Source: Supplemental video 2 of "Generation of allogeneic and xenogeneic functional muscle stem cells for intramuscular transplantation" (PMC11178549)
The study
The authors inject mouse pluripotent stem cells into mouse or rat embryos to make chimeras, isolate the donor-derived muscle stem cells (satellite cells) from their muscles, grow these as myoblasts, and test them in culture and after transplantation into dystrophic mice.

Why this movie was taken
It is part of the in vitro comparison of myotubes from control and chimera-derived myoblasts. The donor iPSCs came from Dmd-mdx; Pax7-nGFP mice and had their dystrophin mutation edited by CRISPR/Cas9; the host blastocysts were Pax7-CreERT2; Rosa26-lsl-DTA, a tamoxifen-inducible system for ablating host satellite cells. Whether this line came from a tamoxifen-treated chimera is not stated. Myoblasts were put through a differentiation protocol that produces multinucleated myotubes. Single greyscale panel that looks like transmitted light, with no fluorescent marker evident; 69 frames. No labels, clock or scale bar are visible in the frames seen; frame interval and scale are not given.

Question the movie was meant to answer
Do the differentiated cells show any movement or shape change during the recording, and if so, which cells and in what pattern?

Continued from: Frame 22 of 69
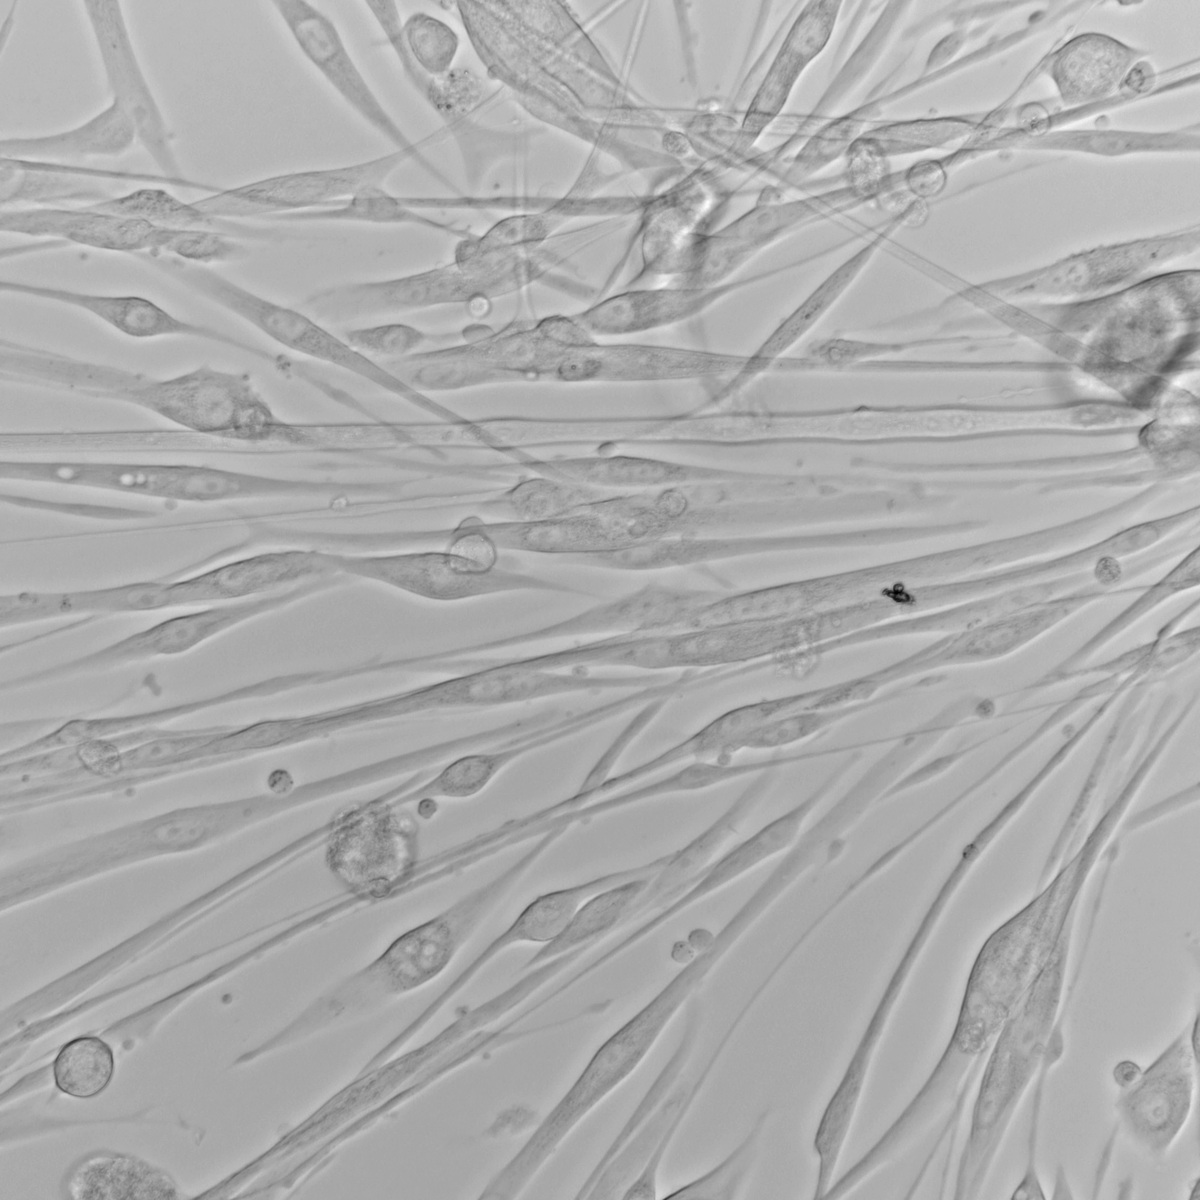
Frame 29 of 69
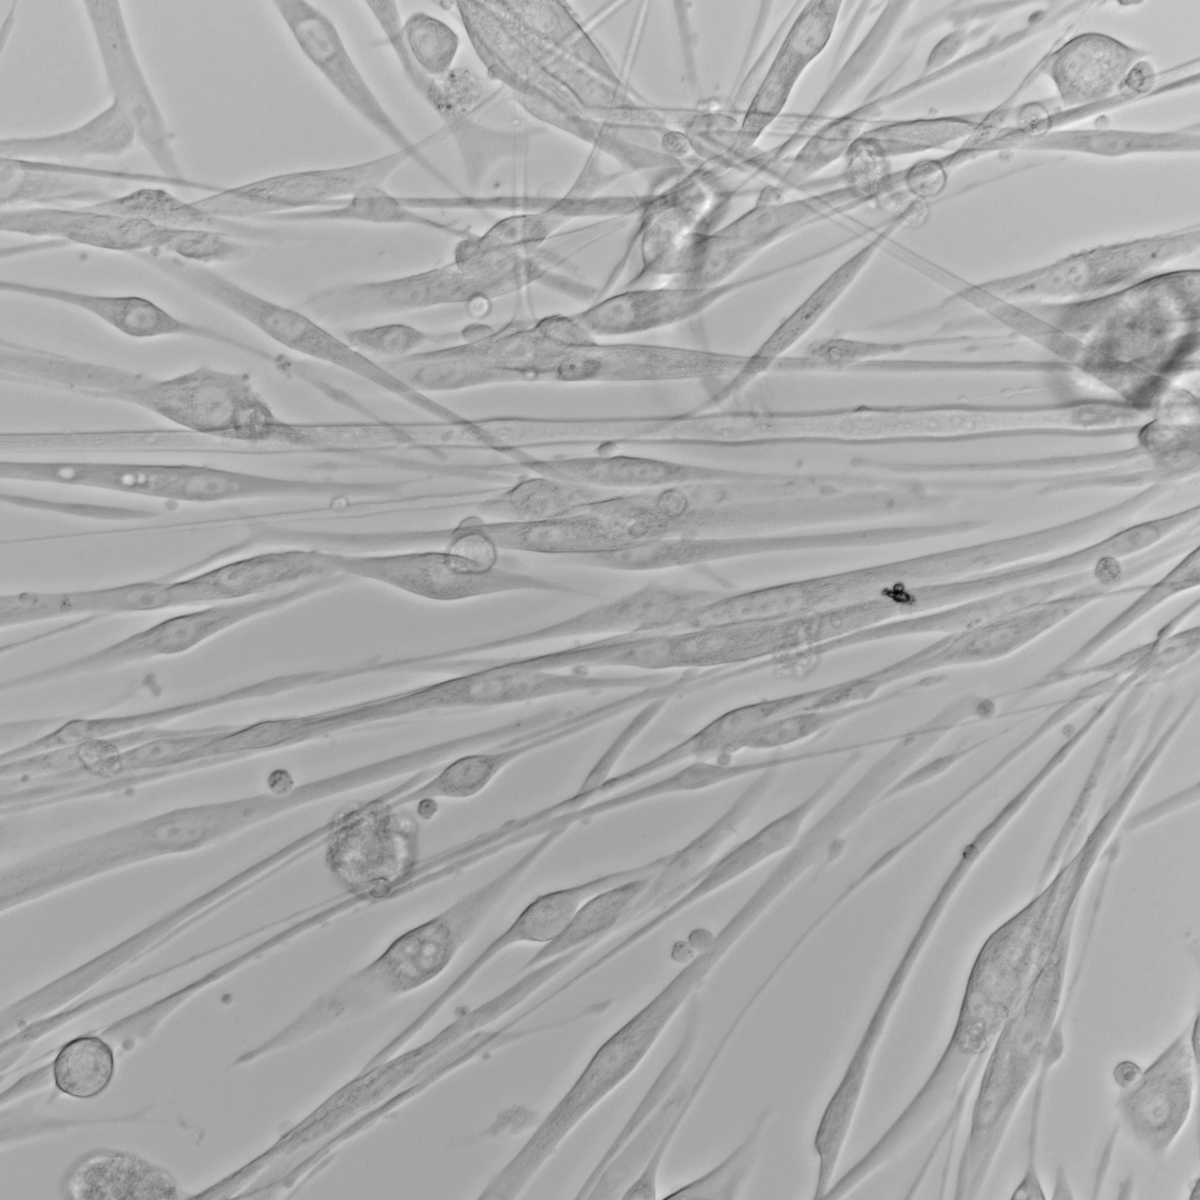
The myotube below the raised central mass twitches sideways again at frame 27, seven frames after the last swing, and has nearly relaxed by frame 29. The broad myotube above the mass moves toward it in the same frame. Four such swings, six to eight frames apart, now support a slow, fairly steady rhythm in this coupled pair. At frames 24 and 25 the lower fibre slides along its axis with the vacuole-bearing fibre, and that fibre moves again at frames 27 and 28.

The outer cluster, relaxed at frames 24 and 25, is drawn along its length from frame 26 to 29 with only a partial release at frame 27. That suggests two firings close together, with the second arriving before relaxation was complete. The speckled myotube contracts near frames 23, 27 and 29.

The short spindle cell finishes a jerk at frame 23 and then creeps slowly back, as a stretched, viscous attachment would. The multinucleated fibre near the round granular cell is quiet, so its earlier firing was a short bout. Membrane threshold and calcium leak from the store are both possible pacemakers, and neither is measured.

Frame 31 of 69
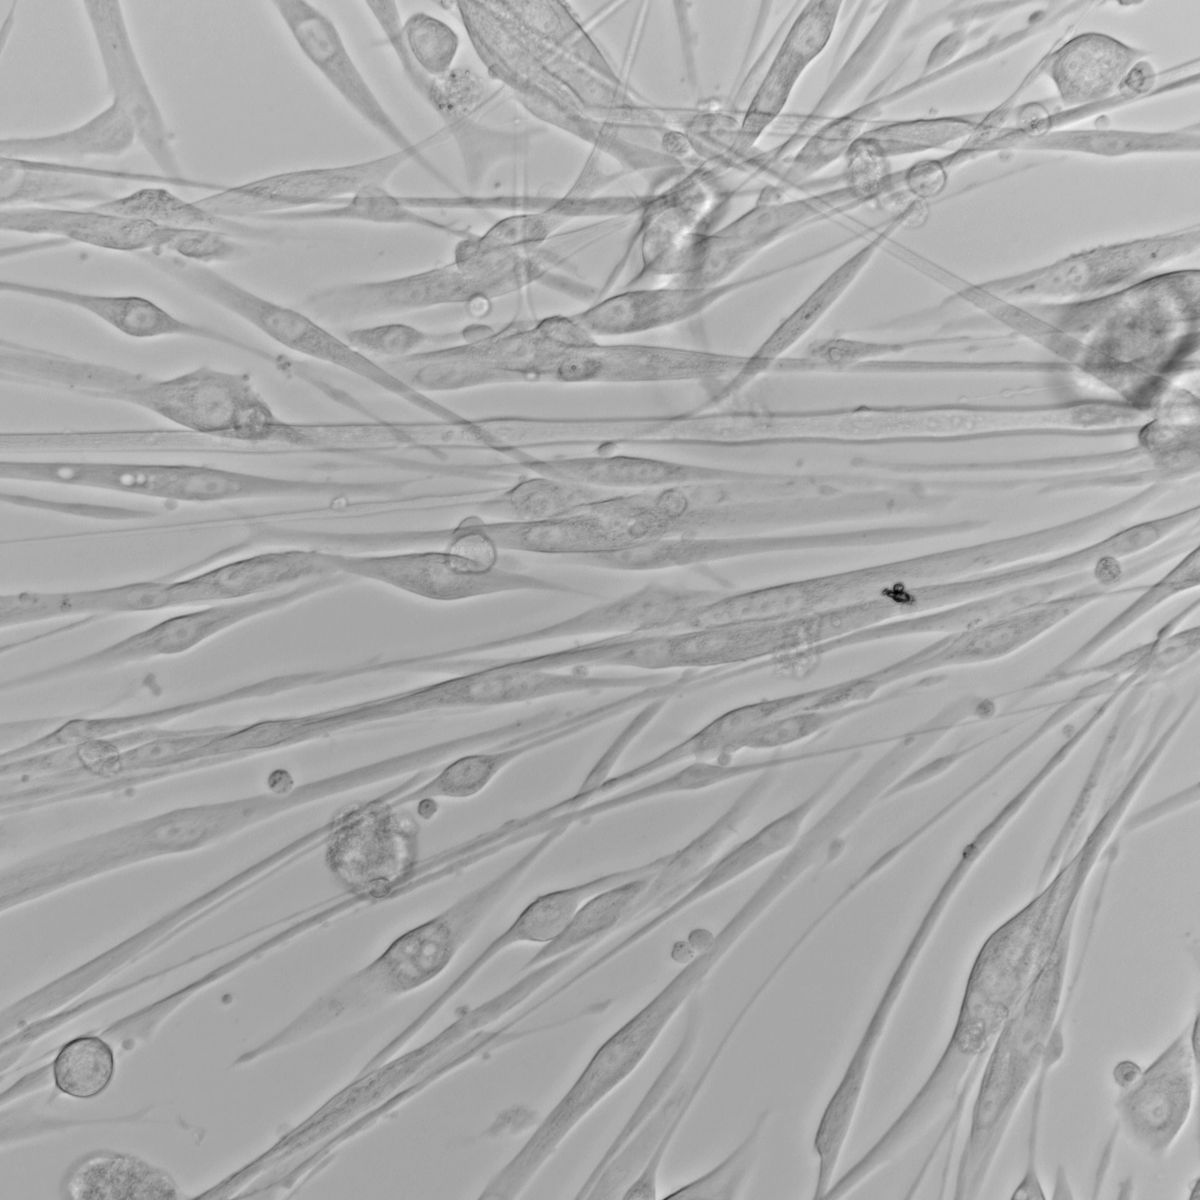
The myotube below the raised central mass slides along its axis toward the larger mass at frame 30 and has mostly returned by frame 31. This is not a weak version of its sideways twitch. The nucleus and the refractile body move along the fibre, while the small upper-edge cell dips slightly away from the central mass instead of being lifted toward it. The vacuole-bearing fibre shifts in the same frame and recovers alongside, and the broad myotube above the mass hardly moves, so this event belongs to the faster axial rhythm.

Two cells moving together in opposite directions could share a membrane or an electrical contact, or could be pulled by one contractile element spanning both; no voltage or calcium is recorded to decide.

The outer cluster has let go after its long spell of activity and rests, and the speckled myotube lengthens again by frame 31. The long myotube beneath shifts by only a trace and the oblique spindle cell not at all.

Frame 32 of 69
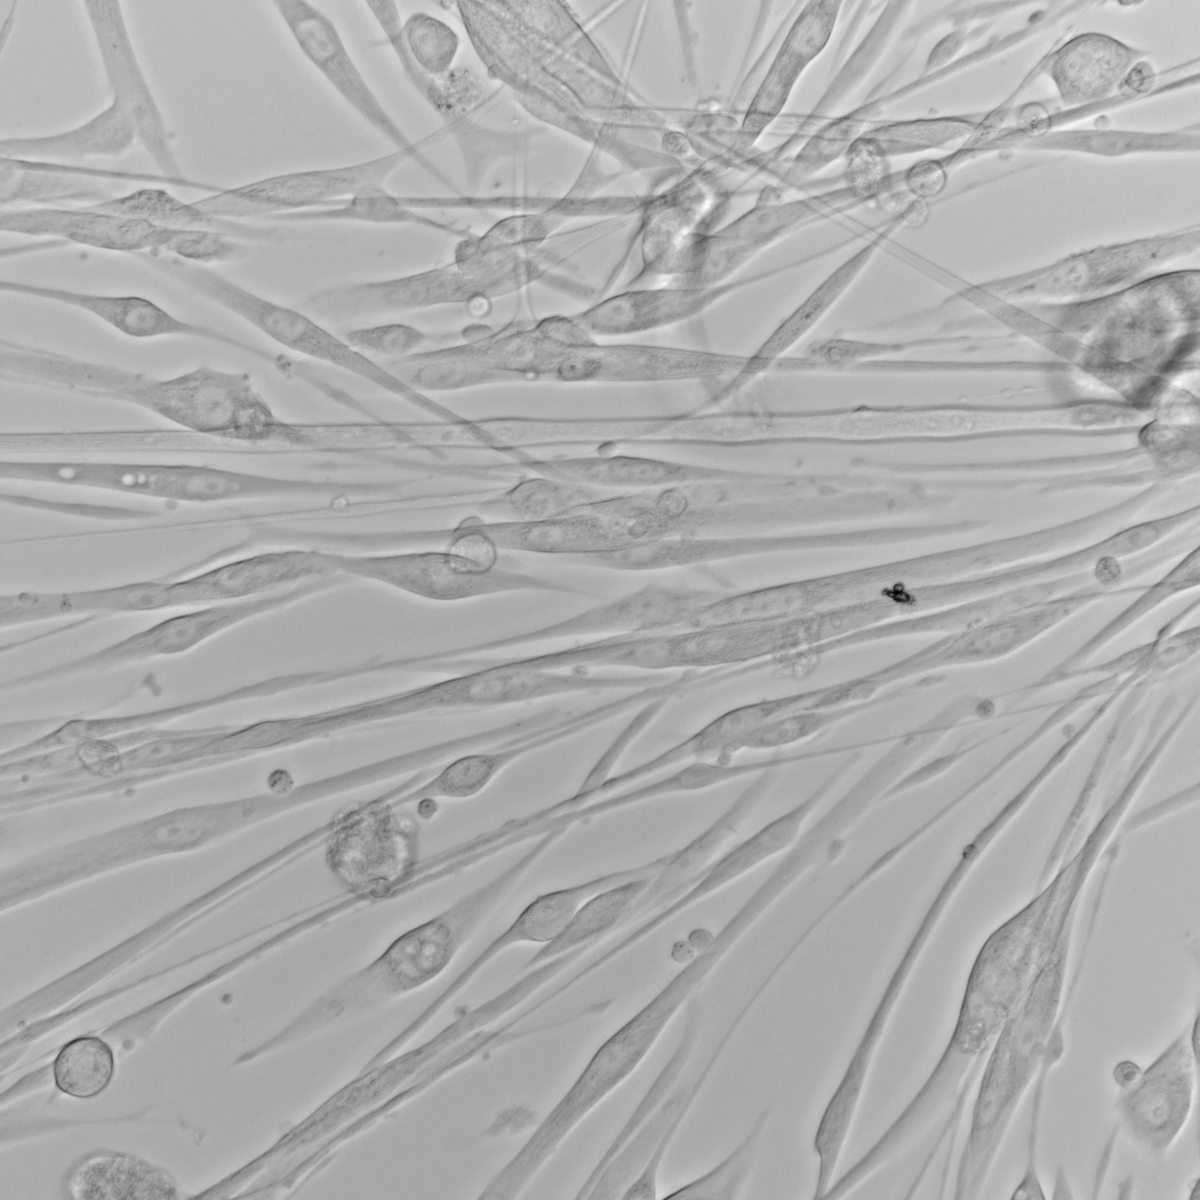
The outer cluster contracts in this single frame step: its cells are abruptly drawn along their length after two frames of rest. The speckled myotube beyond the cell with prominent nucleoli also begins to shorten. Both changes are sudden and local, as a twitch would be.

The myotube below the raised central mass is meanwhile at rest, with its nucleus, refractile body and upper-edge cell settled, and so are the broad myotube above the mass and the vacuole-bearing fibre. The outer cluster therefore fires without them, which argues that it has its own trigger and is not merely tugged by their contractions. The mononucleated cell with prominent nucleoli and the round granular cell lying across the fibres do not shift, so force does not visibly reach them.

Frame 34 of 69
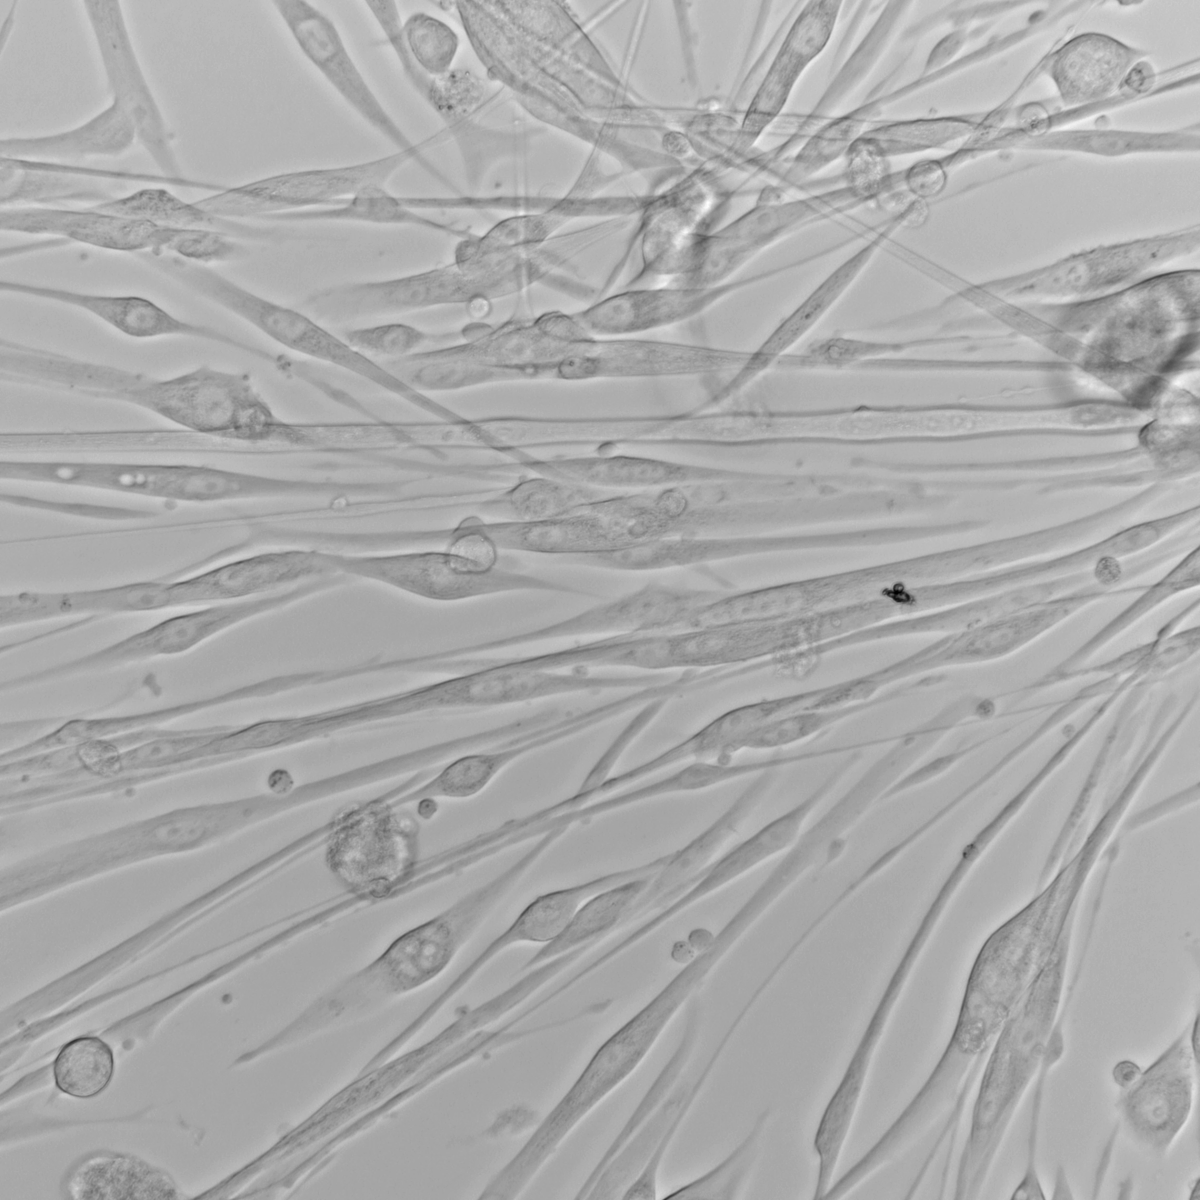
The myotube below the raised central mass shows both of its movements in turn. At frame 33 it slides along its axis toward the larger mass, together with the vacuole-bearing fibre. At frame 34 it reverses and swings sideways toward the central mass, deforming its nuclear region and carrying the small upper-edge cell with it. The broad myotube above the mass moves toward it at frame 34, so frame 34 is the peak of this twitch and not its recovery. It comes seven frames after the previous swing, which keeps the slow rhythm.

The outer cluster, still contracted at frame 33, relaxes at frame 34 just as the lower myotube fires, so the two are out of step. The speckled myotube contracts at frame 33 and has relaxed by frame 34.

The out-of-focus processes above the fibre shift with the swing. They may be tugged by it or may transmit the pull that displaces it. The long myotube beneath and the oblique spindle cell show no twitch.

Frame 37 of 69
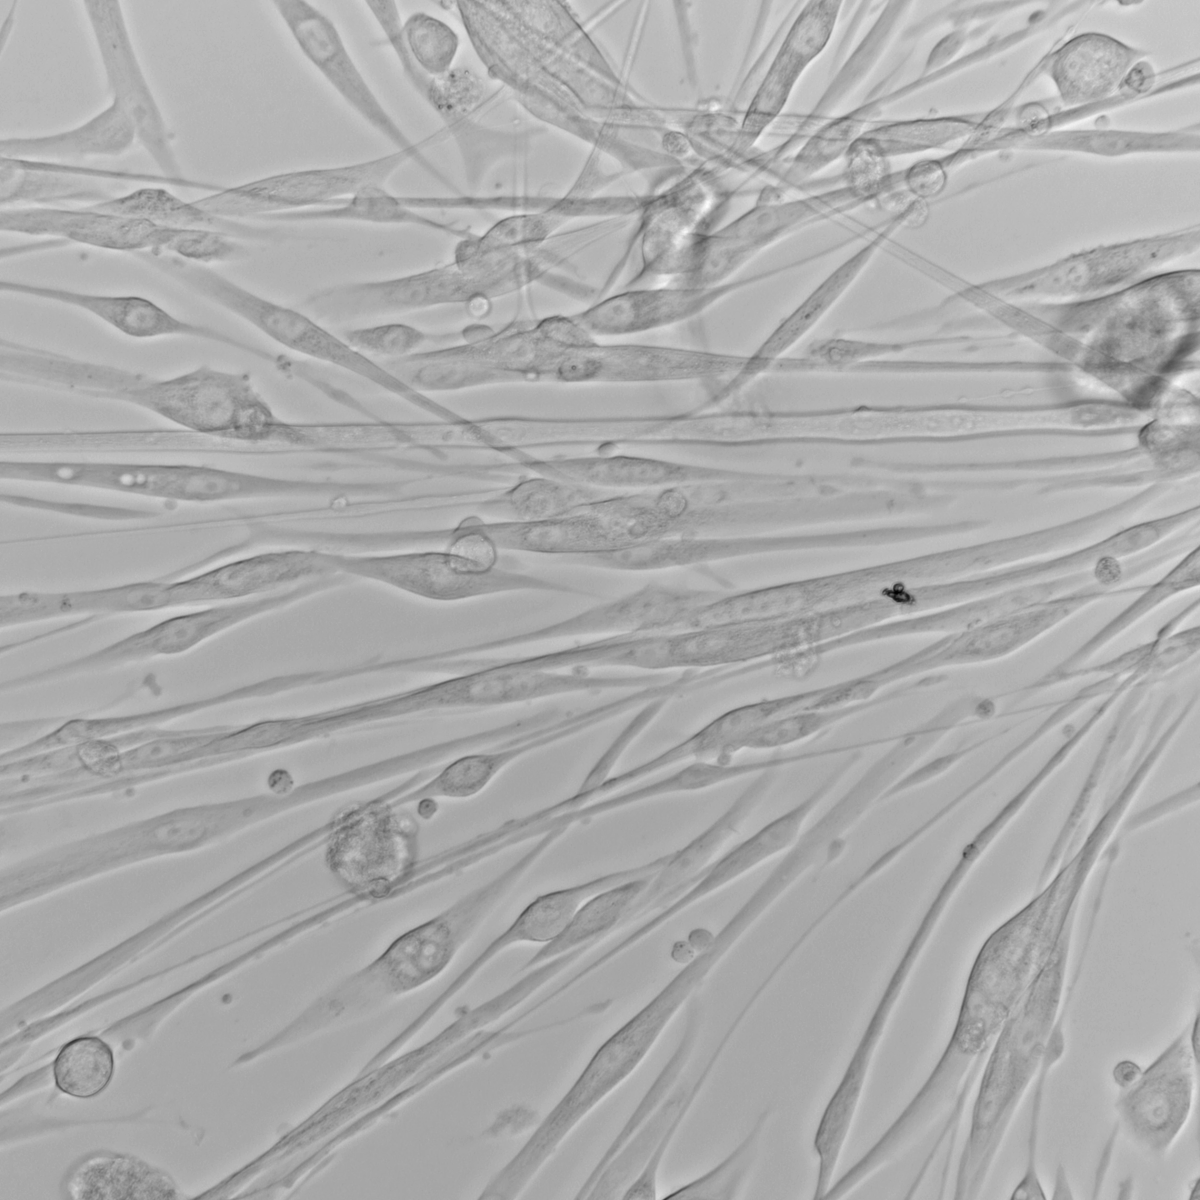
The myotube below the raised central mass relaxes from its sideways twitch within about two frames. It is more than halfway back at frame 35. At frame 36 it slides along its axis toward the larger mass, in step with the vacuole-bearing fibre, and by frame 37 it is close to rest. The return is as quick as after earlier swings, and nothing suggests a prolonged contraction.

Frame 36 is also busy elsewhere. The outer cluster contracts, and the short spindle cell jerks for the first time in about thirteen frames. A cell at the lower margin of the field, partly out of view, moves sharply with its thin process after long stillness. The speckled myotube shortens over frames 35 and 36. Such a coincidence is expected sometimes among independently firing cells, and since these cells have otherwise fired apart it is probably not a common signal.

A single-nucleus cell jerking abruptly is probably a differentiated myocyte that has not fused, although a tug from an unseen contact cannot be excluded. The long myotube beneath and the oblique spindle cell remain without visible contractions.

